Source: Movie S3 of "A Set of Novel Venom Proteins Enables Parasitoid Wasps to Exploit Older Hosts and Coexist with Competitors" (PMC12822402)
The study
The authors compare two parasitoid wasps, Asobara japonica (Aj) and Leptopilina drosophilae (Ld), collected in the same orchard. Both lay eggs inside Drosophila melanogaster larvae. Wasps are given younger hosts (second instar, 60 h after egg laying) or older hosts (third instar, 96 h), and parasitism is measured.

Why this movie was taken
It is part of the description of how each wasp behaves with hosts of each age. Ordinary colour video through a magnifying lens, with no fluorescent marker: one dark winged wasp and several whitish larvae on a pale surface. Single panel, no labels, clock or scale bar; real time and frame interval are not stated. The file carries no movie number. From the look of the wasp and the larvae it is most likely Ld with third-instar hosts, but Ld with second-instar hosts (Movie S1) cannot be ruled out.

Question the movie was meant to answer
What do the wasp and a host larva each do when they meet, and how does the encounter end?

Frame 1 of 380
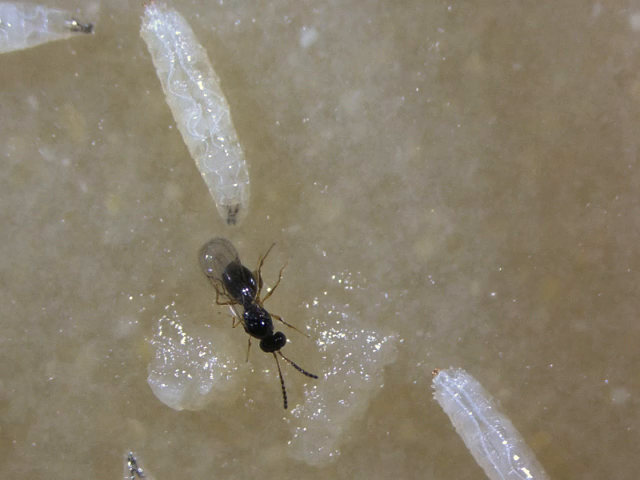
A parasitoid and its potential hosts share this surface, but no attack is under way. The wasp's compact abdomen, with no long external ovipositor showing, and her beaded antennae fit a female Leptopilina. In this genus the ovipositor is known to stay coiled inside the abdomen until use, and females find larvae by walking over food, sensing with antennae and probing with the ovipositor. A successful sting places an egg in the host's body cavity, often with venom that disarms blood-cell immunity.

The Drosophila larvae are about 2.4 times the wasp's body length, against about one and a half times in the companion clip of this wasp type with second-instar hosts, so these are very probably third instars; their orange-tipped posterior spiracles agree. Through their translucent cuticle run two pale, air-filled tracheal trunks, and dark mouth hooks mark the head. Beneath that cuticle, segmental muscles and touch- and pain-sensing neurons let larvae crawl, recoil or, as known from other work, roll when stung. A larger host offers more food but probably can resist more strongly, so the experiment asks whether she can subdue it and lay.

The wasp now stands with her antennae extended toward a glistening patch, probably food, and faces away from the nearest larva, whose head lies just behind her wing tips. They are close but not touching, so which animal will start the encounter is open.

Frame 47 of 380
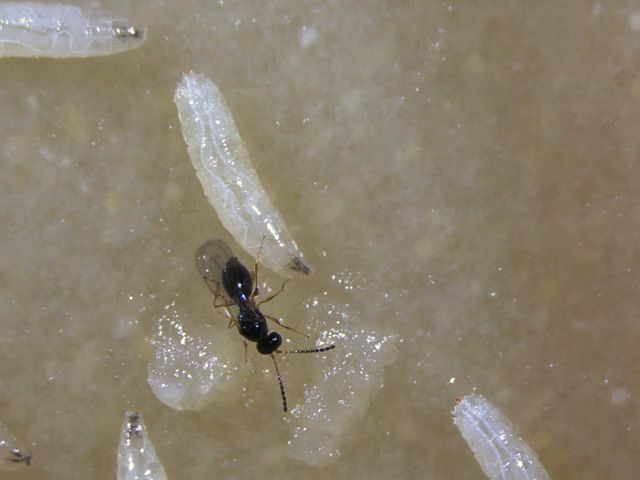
The larva starts this encounter. It crawls up from behind, bends its head to one side of the wasp's wings, and slides forward until its front end lies beside her abdomen, under or against a hind leg. Its tracheal trunks buckle in shortened segments and straighten in stretched ones, as expected when waves of body-wall muscle contraction drive the crawl. The mouth hooks reach out ahead, probably to grip the surface. Other larvae advance too, so this looks like ordinary foraging rather than a reaction to her.

The wasp holds her ground. Her antennae keep shifting, and one finally swings out to the side the larva is approaching. Leg mechanoreceptors have probably registered the touch, although odour sampling could produce the same antennal movement. She has not turned, and no ovipositor is visible. The larva shows no recoil or rolling, so nothing suggests a sting: they are in contact, or nearly so, without an attack.

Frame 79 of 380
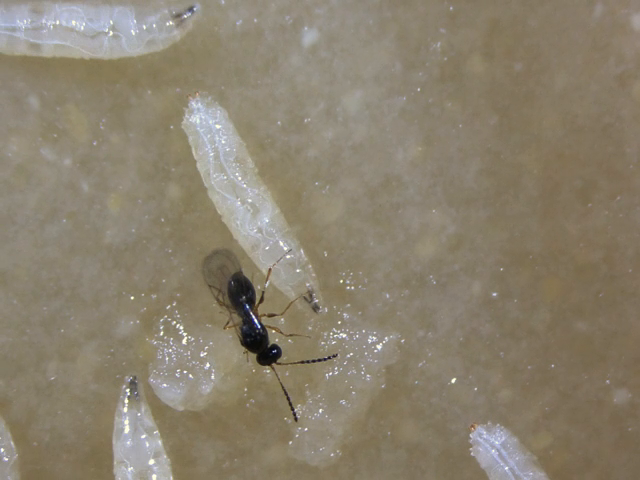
The larva gains a little more ground, then stalls with the wasp's legs on it. It first draws its mouth hooks back into a blunt, rounded front, then thrusts them out and hauls its body forward, one more cycle of the crawl. After that its head and tail barely move, although neighbouring larvae continue to crawl. Gentle touch near the head is known to make Drosophila larvae hesitate, through chordotonal and other touch-sensitive neurons, so the legs could be the cause. Its mouth hooks have also reached the edge of the glistening patch, so it may simply have stopped to feed.

The wasp's hind and middle legs now overlie the larva's front segments, so contact is much more likely than before. Her antennae swing together, then spread again, and she shifts her body slightly, but her abdomen does not curl under and no ovipositor shows. With no rolling or writhing either, the pause is not evidence of a paralysing sting: she is touching a host without yet visibly attacking it.

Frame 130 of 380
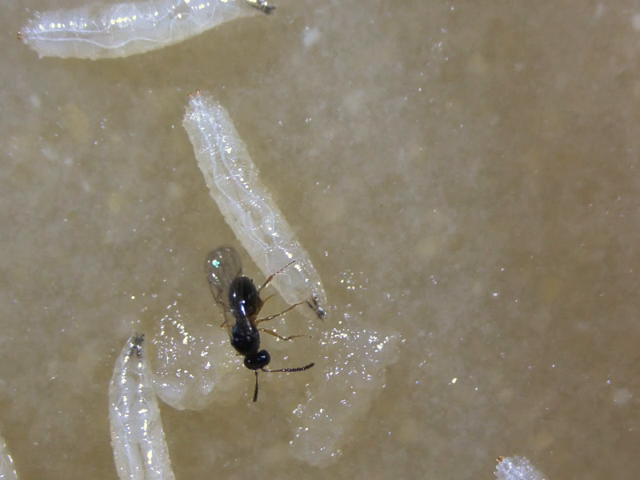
The wasp's behaviour begins to shift from standing to what may be preparation for a sting. She first sweeps one antenna round, then draws both in so they look shorter and bent. By the end she has pivoted over planted feet, her abdomen a little nearer the larva and her head farther away, with her wings tilted. Her hind and middle legs stay on its front segments, the hind foot at one spot. Parasitoids typically brace and angle the abdomen before unsheathing the ovipositor, so touch or host odour through the legs may be driving this. The brownish structure that now shows between abdomen and larva is the thick upper part of a hind leg, continuing into a thin shin, and not an ovipositor. A simple posture adjustment remains possible.

The larva stays in place. Its mouth hooks shift slightly and its tracheal trunks straighten as the body relaxes or lengthens by about a twentieth, so it is not immobilised, and it neither rolls nor flees. A second larva crawls up to the other glistening patch beside her, supporting ordinary foraging. No sting is established yet.

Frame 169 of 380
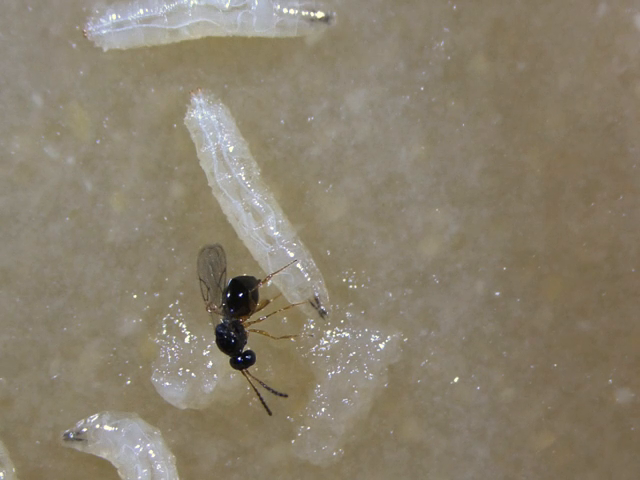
The wasp takes up a stance that would bring her sting within reach of the host. With her legs still braced across its front end, she rolls progressively onto one side: her wings slide to the side away from the larva, her abdomen and thorax come into profile, and her underside turns toward it. A *Leptopilina* ovipositor emerges near the abdomen's ventral rear, where a tiny dark point now stands clear, so this roll could aim it or accommodate one already inserted. In the companion clip described as a successful egg-laying in a younger larva, the wasp also tilts beside her host with her legs across it, and no ovipositor can be seen there either. The stance therefore fits an attack, but not seeing the ovipositor tells us little. Her antennae extend and spread, then close together and hold still, which suggests she has shifted from searching to handling. The thin strand reaching the larva beside her abdomen is a hind leg. Leaning away from the host remains possible.

The gripped larva barely moves at either end, while one neighbour keeps crawling and another bends away from the food. The host in the companion clip ends up motionless, so this stillness would fit a sting already made, but feeding or touch-induced freezing could also explain it. It shows no rolling defence.

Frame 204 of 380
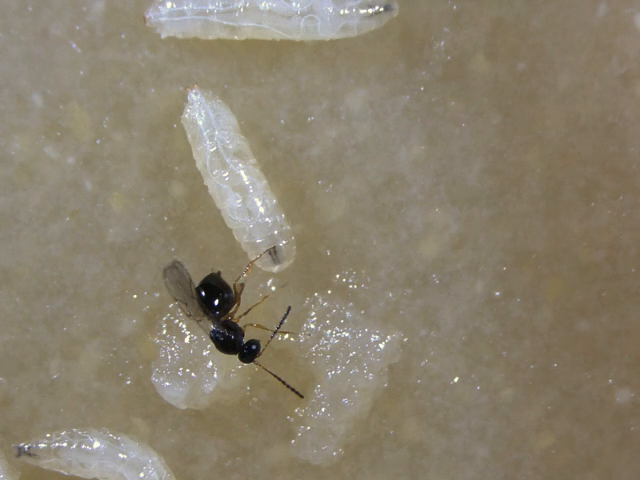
The larva breaks its stillness by recoiling from the wasp. Its mouth hooks begin to draw back while she is still in position; its front end then pulls away abruptly, shortening the body by about a fifth with the tail almost fixed. The hooks now lie inside a blunt head, which suggests strong longitudinal-muscle contraction rather than a step of backward crawling. In other work, third-instar larvae attacked by *Leptopilina boulardi* on the front segments mostly back away or writhe, while rolling comes mainly from attacks on the middle of the body (PMC3808285). A recoil without rolling is thus what either her legs or a sting near the head could produce.

The wasp had stayed nearly motionless, spreading her antennae and raising one toward the host. By the end she has pivoted her abdomen away, leaving a hind leg by its head. Whether she moved or was dislodged is unclear. A gap now separates her abdomen from the larva with only a leg seen across it, although something as thin as an ovipositor might not show. The sideways stance did not lead to a visible sting, and the vigorous contraction argues against sustained paralysis.

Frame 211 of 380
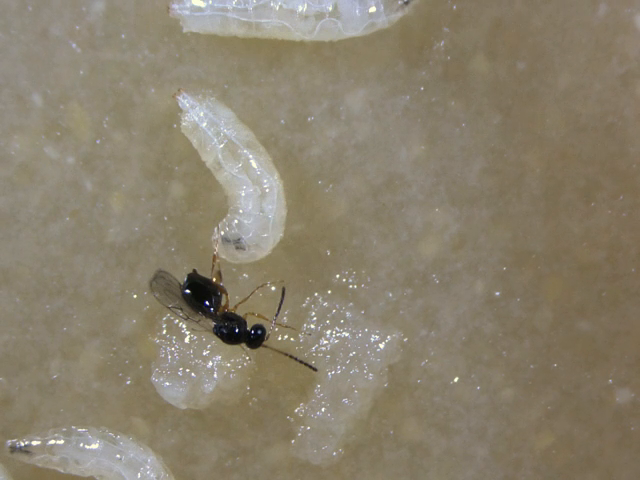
The larva turns from recoil to a sharp sideways bend, the most vigorous response it has made so far. At first its front stays short and blunt, with the mouth hooks drawn in, while the wasp swings her abdomen farther round. Then, abruptly, its front half curls toward her abdomen and the tail hardly shifts. Such a C-shape needs stronger longitudinal-muscle contraction on the inner side of the curve than on the outer. In other work, this bend can begin nociceptive rolling, driven by class IV body-wall neurons, but it also occurs in ordinary head-turning after touch. No roll has followed yet.

Her hind leg stays against the head and its tip travels with it as her body pivots, so the larva is probably pulling her, although she may be repositioning herself. The mouth hooks could even have caught the leg. The thin link looks like a leg rather than an ovipositor, so a sting remains unproven, but a paralysed host could not bend this strongly.

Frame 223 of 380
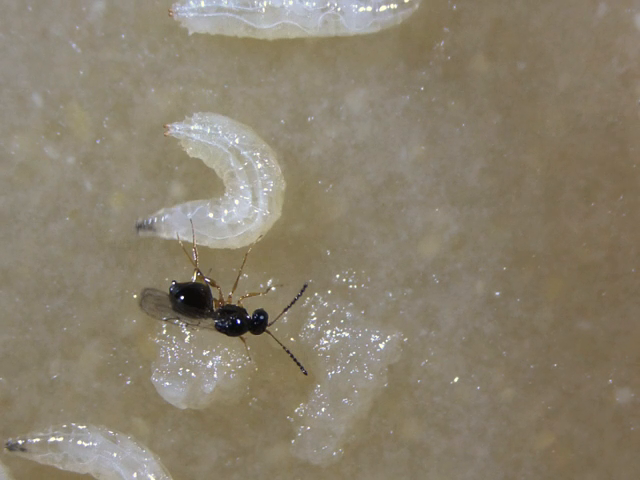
The larva turns its bend into a C-shaped turn and then thrusts its head out past the wasp, but the contact does not break. Its front end first stays blunt. It then abruptly re-extends its mouth hooks back toward its own tail, and finally swings and stretches its head out behind her abdomen. Contraction along the inner side, then circumferential muscles squeezing body fluid forward, would produce this bend and extension. It could be an escape turn or an attempt to reach the irritated spot. In every picture both tracheal trunks run along its upper face, so its back stays up and no roll is seen.

The wasp keeps in touch by rotating alongside and planting another leg on the larva's flank, which looks more like holding on than retreat. The hooks now lie clear of her limbs, weakening my earlier idea that they had caught her leg. Two fine strands span the gap beneath her abdomen; both have joints and thicken toward her body, so they are her two hind legs. The tip of her abdomen stands free of the larva, so no sting is visible at this point. The larva is plainly not paralysed.

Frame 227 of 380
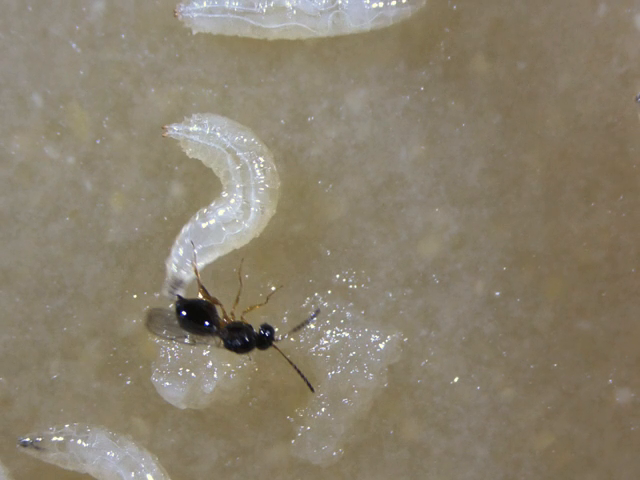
The larva swings its head back to the wasp, bringing its mouth hooks against or very near the tip of her abdomen. Its rear half keeps its curve while the front bends the other way, making an S. This requires stronger longitudinal-muscle contraction on the side nearer her and shows that the larva still controls its front segments. The return weakens my idea of a simple escape turn: it now looks more like a defensive head swing at the irritant, though an attached ovipositor could also be drawing the head toward her. A bite cannot be resolved, and there is no roll.

The wasp shifts her body away from the larva and angles her abdomen, and a middle leg loses the flank, while a hind leg still overlies the front segments. She was probably pushed, although she may be repositioning. All the animals freeze and then move together, so repeated video frames may exaggerate the suddenness.

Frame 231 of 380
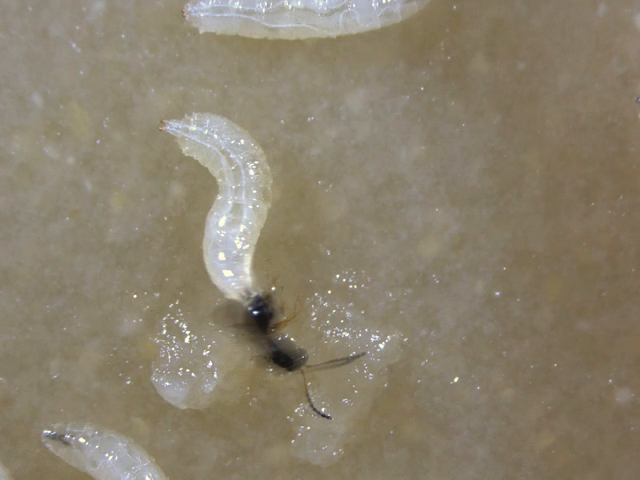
The larva whips its head across to the other side, and the wasp goes with it, so the two now look mechanically joined. Its S-curve opens out as the contraction in the front segments switches sides, and the head travels about a third of a body length while the tail stays almost fixed. Her abdomen tip moves the same distance in the same direction and stays against the head. Her body swivels and blurs, and the hind leg that lay over the front segments no longer visibly grips them.

Shared movement without an obvious leg hold favours a link at the abdomen tip. An inserted ovipositor would explain it, but so would mouth hooks biting her, and she could simply have been shoved or have stepped along. This makes dragging more likely than the simple push I suggested last time. The thrashing is probably an attempt to throw her off, and it shows no paralysis. The neighbours also jump after a freeze, so the true speed is uncertain.

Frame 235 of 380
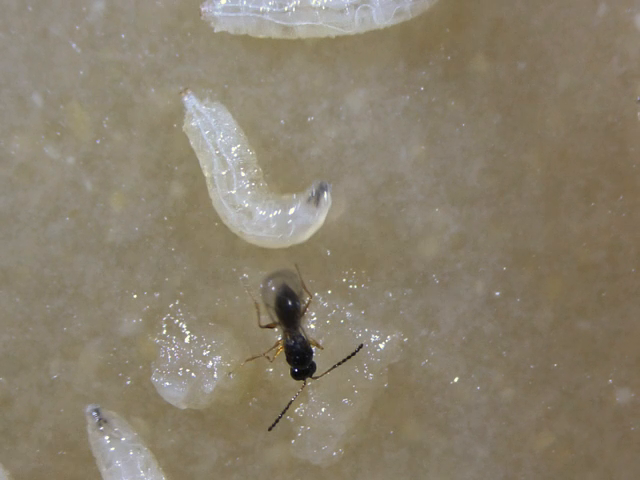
The larva breaks free of the wasp, and the encounter has, for now, come apart. Its head no longer meets her abdomen: the body makes a J, with the front segments curled up and away from her, mouth hooks blurred by motion, and the tail shifted too. Strong longitudinal contraction on the inner side of that curve shows its motor system is intact, so there is no sign of paralysis. The release itself is not shown, because the animals freeze and then jump, so a quick roll during the gap cannot be excluded.

The wasp stands upright on her legs, wings folded back, antennae spread, her abdomen facing the larva across clear ground. No ovipositor or leg spans the gap, so whatever coupled them has let go. The larva may have thrown her off, or she may have withdrawn by herself, and mouth hooks losing their grip on her would look the same. Separation therefore cannot tell us whether she stung or laid an egg. She is not visibly pursuing the host.

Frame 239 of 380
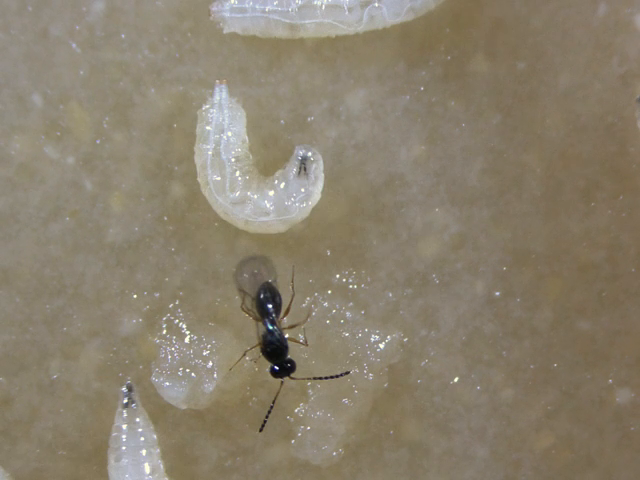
The freed larva tightens its bend from a J into a U, so the defensive contraction outlasts contact with the wasp. Its head curls back toward its own tail, and the whole body draws slightly away from her. Longitudinal muscles along the inner side must still be shortening strongly, which again rules out paralysis at this moment. Both posterior spiracles and both tracheal trunks show side by side at the rear, and the trunks lie at nearly the same place across the body as before. Its back is therefore still up: it bends hard but does not turn about its long axis. In other work, rolling is a C-bend plus axial rotation that carries the larva sideways (PMC11357356); only the bend is seen here, although the pose changes between two successive pictures.

The wasp shifts sideways and sweeps one antenna outward, her wings now lying to one side of her abdomen. She still faces away and leaves the gap open, with no ovipositor visible, so she is neither re-engaging nor clearly leaving.

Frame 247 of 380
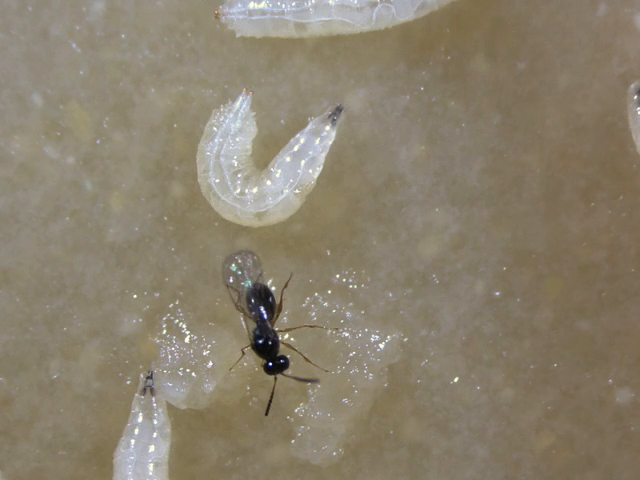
The larva moves from defensive curling toward what looks like escape crawling. Its blunt head first narrows as the mouth hooks come forward. The front third then lengthens and straightens, opening the U toward a V, with the hooks pointing away from the wasp. Longitudinal muscles in the front segments must be relaxing while circumferential muscles probably squeeze body fluid forward, as in the reach of a crawl. The rear stays bent, with both tracheal trunks still on its upper face and shifted only slightly, so it has at most tilted a little rather than rolled. The coordinated reach also shows no paralysis, although a brief sting that has already worn off, or an egg already laid, cannot be excluded.

The wasp does not follow. She keeps her head away and the gap open, spreads two legs sideways into a wider stance and sweeps an antenna, perhaps regaining balance or sampling the food. No ovipositor is visible. A neighbouring larva continues to the food edge beside her, apparently undisturbed by the struggle.

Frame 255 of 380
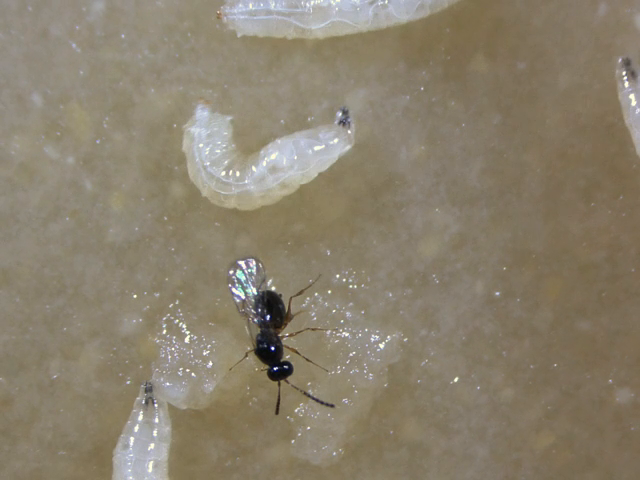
The larva uncurls further. Its front half swings outward first. Then the tail flicks outward while the head hardly shifts, opening the V into a shallow hook, and the midbody draws away from the wasp. Inner-side longitudinal muscles must be relaxing, with outer-side muscles probably helping to straighten it. The two tracheal trunks now run close together nearer the outer side of the bend, so the rear has tilted a little toward the wasp. That is far short of a roll, and the tilt may simply come from the body uncurling. The larva is mobile but has not yet crawled off.

The wasp lets the gap widen. She rolls part way onto her side again: her abdomen looks rounder, her wings shift, the small point at its rear comes into view, and a hind leg reaches outward while one antenna sweeps over the food. She does this with no host within reach on that side, so the same sideways roll during the contact need not have meant a sting. It fits rebalancing or grooming better than pursuit, and egg laying remains unresolved.

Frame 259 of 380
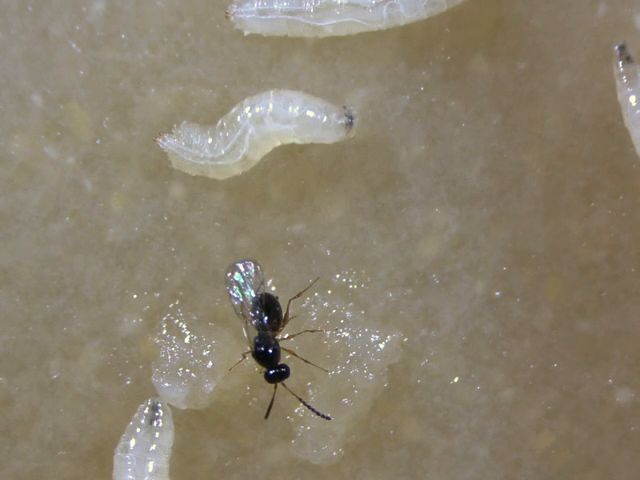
The larva swaps its one-sided defensive bend for an S-shaped wriggle. Its tail swings outward and its midbody jumps away from the wasp, while the head stays almost in place with the mouth hooks partly drawn in. The front half now arches away from her and the crumpled rear keeps its old curve. Longitudinal contraction must therefore have switched to the side nearer her in front while persisting on the opposite side behind.

Nociceptive rolling, as known from other work, holds a C-bend as the body turns and moves sideways (PMC11357356), so this S-shape favours writhing or straightening to crawl. The body does shift sideways, by about half its own width, but a full turn on its axis should carry it about three widths, and tracheal trunks still show on the upper side of the rear. Such segmental control shows no paralysis.

The wasp makes only small body and antennal shifts and keeps her hind leg out. She lets the gap widen, and shows neither pursuit nor an ovipositor. The larva beside the food draws in its mouth hooks, probably as part of feeding or crawling.

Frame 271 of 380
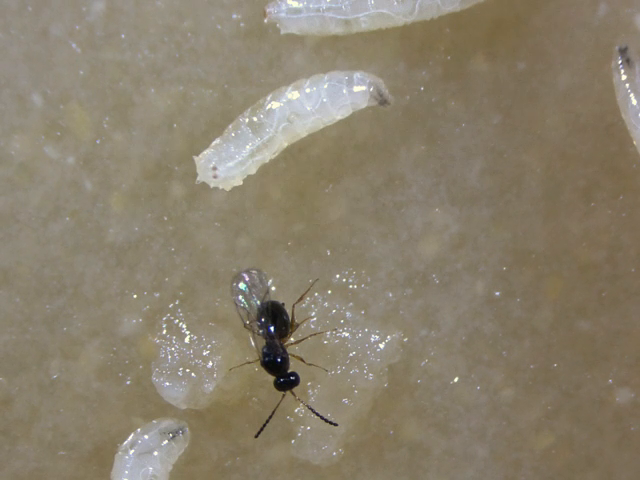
The larva straightens out of its wriggle, so defence is giving way to escape, though it has hardly travelled yet. Its midbody first arches farther from the wasp and the tail draws in while the head barely advances. Then the S opens into a shallow arc and the head reaches ahead by about a fifth of a body length. The tail moves as far, but mostly sideways toward the wasp, so the body swings to a new heading and lengthens while its middle gains only about a tenth of a body length. Relaxing longitudinal muscles would produce this, and it supports straightening to crawl over continued thrashing; a complete crawling wave is not seen. Both posterior spiracles now face the viewer, so the tail end has tipped up, but no roll is seen. This coordination rules out paralysis now, not an egg already laid.

The wasp edges slightly toward the food, extends her drawn-in antenna and spreads both ahead, probably sampling odours there. She does not pursue the host. The larva feeding beside her pulls its head off the food and bends aside without contact, probably ordinary head-casting.

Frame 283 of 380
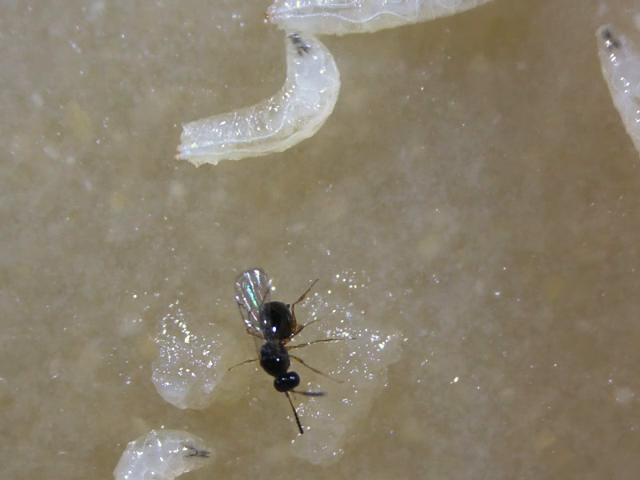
The larva now redirects its escape with a large turn away from the wasp rather than crawling straight on. It first straightens and points its mouth hooks ahead. Its front then thickens and swings outward, and finally its front half folds through roughly a right angle, carrying the head up to a neighbour's tail end, perhaps touching it. Longitudinal contraction must have switched to the side farther from her. This resembles the head-cast and turn that larvae use to choose a new heading, though lingering irritation could also drive it.

Its tail slips back by about a tenth of a body length, so little ground has been gained. The spiracles move from facing the viewer to the tail's edge as the raised tail end drops and swings, and the tracheal trunks run toward the side nearer the wasp, so its back is tilted toward her but it has not rolled.

The wasp stays planted and swings both antennae toward the food, probably sampling it. She makes no pursuit, and egg laying remains unresolved.

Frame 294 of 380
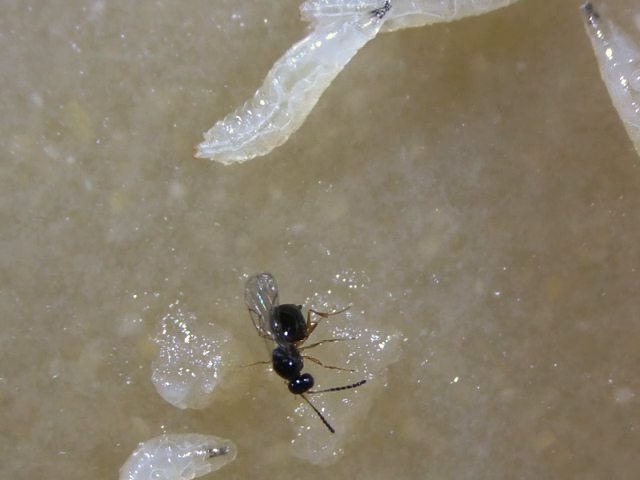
The larva opens the right-angle bend and reaches over its neighbour, so the turn in my last note was a head-cast rather than its final heading. It first pushes its mouth hooks out at the neighbour's tail. Then, after a pause, its head jumps onto the neighbour's rear, and the rest of the body straightens behind it. The inner-side longitudinal muscles must be relaxing, while circumferential contraction probably lengthens the front. Its tail advances only slightly, so it has gained reach more than ground. The tracheal trunks now run nearer the middle of the rear, which supports righting.

The neighbour edges forward as it is touched. Touch at the tail is known to evoke forward crawling, but it may simply have been moving on.

The wasp pivots slightly, rolls farther onto her side and keeps her antennae spread over the food. Her hind legs draw together beside her abdomen, probably grooming or rebalancing. The tiny point at her abdomen's rear is not new: it showed before the struggle, even when she stood nearly upright, so it is part of the abdomen, probably the tip that covers the ovipositor, and not a leg or an extended sting. She now lies almost as far over as during the contact with no host on that side, and she does not pursue.

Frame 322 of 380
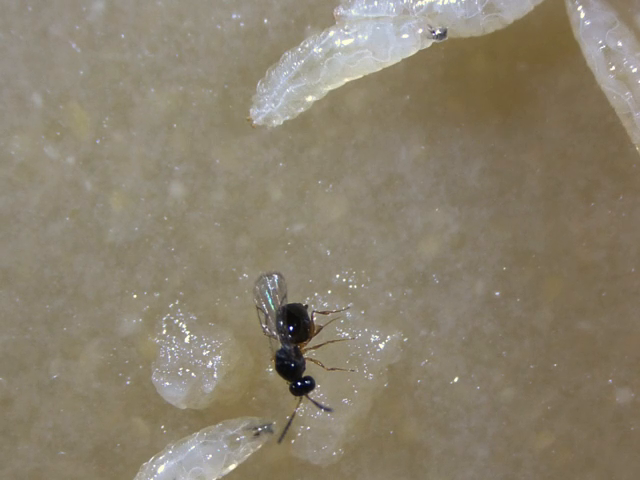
The larva finally crawls away from the wasp rather than only reaching. Its head works steadily along the neighbour's flank, then its tail draws up sharply, leaving both ends about a quarter of a body length farther on. Longitudinal contraction behind and lengthening in front would produce this, so its locomotor circuits are working. Both tracheal trunks run side by side along the rear, which supports completed righting. Normal crawling excludes lasting paralysis, but not an egg already laid.

The wasp lets it go, and a new encounter may be starting. A second larva crawls toward her head, extending its mouth hooks in steps, until they nearly meet an antenna. She swings both antennae toward its side and draws them in, probably sensing its odour or movement, although she could be tapping the food. Her body barely moves and she stays rolled on her side, with no host within reach of her abdomen.

